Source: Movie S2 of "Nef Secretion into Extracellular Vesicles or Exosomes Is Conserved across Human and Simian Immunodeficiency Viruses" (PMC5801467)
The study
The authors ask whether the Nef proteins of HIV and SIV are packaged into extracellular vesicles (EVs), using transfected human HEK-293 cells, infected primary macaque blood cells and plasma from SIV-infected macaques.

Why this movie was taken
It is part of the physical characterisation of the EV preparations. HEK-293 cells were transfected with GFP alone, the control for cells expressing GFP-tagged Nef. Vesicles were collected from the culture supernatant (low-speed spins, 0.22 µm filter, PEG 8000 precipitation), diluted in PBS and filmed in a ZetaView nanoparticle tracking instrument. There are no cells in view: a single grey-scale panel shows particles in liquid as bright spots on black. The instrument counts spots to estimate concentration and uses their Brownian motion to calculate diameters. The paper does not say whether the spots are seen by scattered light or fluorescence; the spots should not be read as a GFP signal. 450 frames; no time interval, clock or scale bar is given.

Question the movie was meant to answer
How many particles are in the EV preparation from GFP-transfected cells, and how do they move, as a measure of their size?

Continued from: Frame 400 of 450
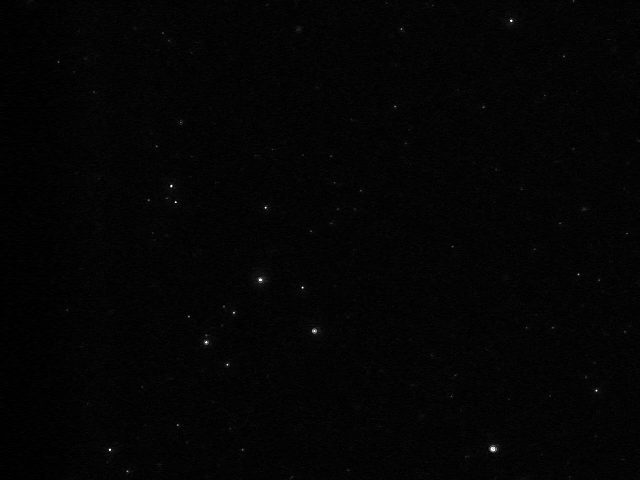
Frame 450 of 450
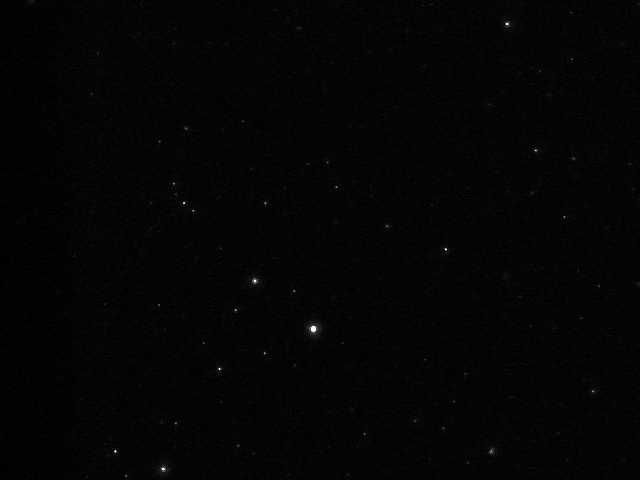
The particles finish as they began, diffusing singly in mixed directions with no abrupt jump, so the recording fits five 90-frame blocks. The brightest shifts only about three pixels while several small neighbours move about nine, yet another small one barely moves, so size still needs many steps per track.

The brightest recovers unevenly, with dips near frames 417–420 and 433–435, and ends at its brightest for this interval almost in place, though below its earlier peak. The gradual rise suits a return in depth and the quicker dips suit tumbling or interference, so its dimming near 400 stays open. The lower particle flares at 422 and again around 434–438 and ends as an uneven patch, which still fits tumbling.

The particle that had brightened lower left of centre weakens by 408, recovers briefly and nearly vanishes, while one right of centre brightens late. A faint one near the lower edge grows more than tenfold brighter from about frame 422 and gains a halo, with no neighbour joining it, so it too probably moved into the lit depth. The upper-left group keeps rearranging without sticking. I see no aggregation; absolute diameter and concentration need the missing time, scale and sampled volume.

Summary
HEK-293 cells release membrane vesicles, but the PEG-precipitated particles seen here, from cells expressing GFP alone, may also include protein aggregates and lipoproteins, whose diameters resemble those of small vesicles [PMC12727789]. In PBS, water molecules push them about at random, and smaller particles diffuse faster on average.

Throughout frames 1–450 the particles stay dispersed and wander singly, with no fusion or clumping seen. They jump abruptly at frames 91, 181, 271 and 361, probably because they kept diffusing through unrecorded gaps between five 90-frame blocks. Each gap is worth very roughly 20–35 frames of diffusion. Three companion movies, from mock, GFP and HIV Nef-GFP cells, break at the same frames, so the gaps belong to the recording, not the sample.

Visibility changes in two ways. Most bright particles brighten and fade smoothly over ten frames or more, as expected for movement in depth; the dim ring-like particle near the centre at frame 1 becomes the brightest after frame 181. A few, including the lower one, switch within a frame or two throughout, independently and almost in place.

A slow shared drift underlies the diffusion, about two pixels per block toward the lower edge. Faint and bright particles share it, so slow movement of the liquid fits better than settling of large particles. Bright particles followed to the end finish roughly 10–20 pixels lower.

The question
The movie answers this partly. Each block shows about 25–35 distinct particles and 70–80 in all per frame, within the 50–200 per frame used in another ZetaView study [PMC11080698]. That gives a count per field but not per millilitre, because the sampled volume and dilution are unknown.

Within blocks the mean squared displacement grows in proportion to time, as free diffusion requires. The brightest particles diffuse about half as fast as the faintest, which suggests mixed sizes, but the link is loose. The lower particle is among the slowest, at about a quarter of the typical rate, implying a hydrodynamic diameter roughly four times the typical one. Absolute diameters need the frame interval, scale, temperature and viscosity, with tracks cut at the jumps and drift removed. Nothing here distinguishes vesicles from other particles.

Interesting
1. Persistent flickering. Among bright particles, strong flicker goes with slow diffusion (median under half that of steady ones), and the lower particle looks stretched along changing axes. Large irregular aggregates tumbling, perhaps made by PEG after filtration, fit this. Sure of independence, moderately sure of the cause, since interference is possible. Test with electron microscopy, detergent treatment and vesicles purified without PEG.

2. Loss of bright particles. Strongly bright particles fall from about ten or eleven at frames 1–181 to three to five at frames 361 and 450, while the total stays similar. Drift, movement in depth or settling could bias the sample against large particles. Fairly sure of the loss, not of its cause; the companion mock movie shows little such loss. Test with size-standard beads, a longer recording, and checks for convection.

3. Close approach without sticking. Particles crowd near frame 293, and the pair left of centre that nearly touches at 360 is apart at 361. This suggests little attraction in PBS, with low confidence because depth is hidden and identities across the gap are uncertain. Test by re-measuring over hours, at several dilutions and with residual PEG removed, alongside Nef-GFP preparations.

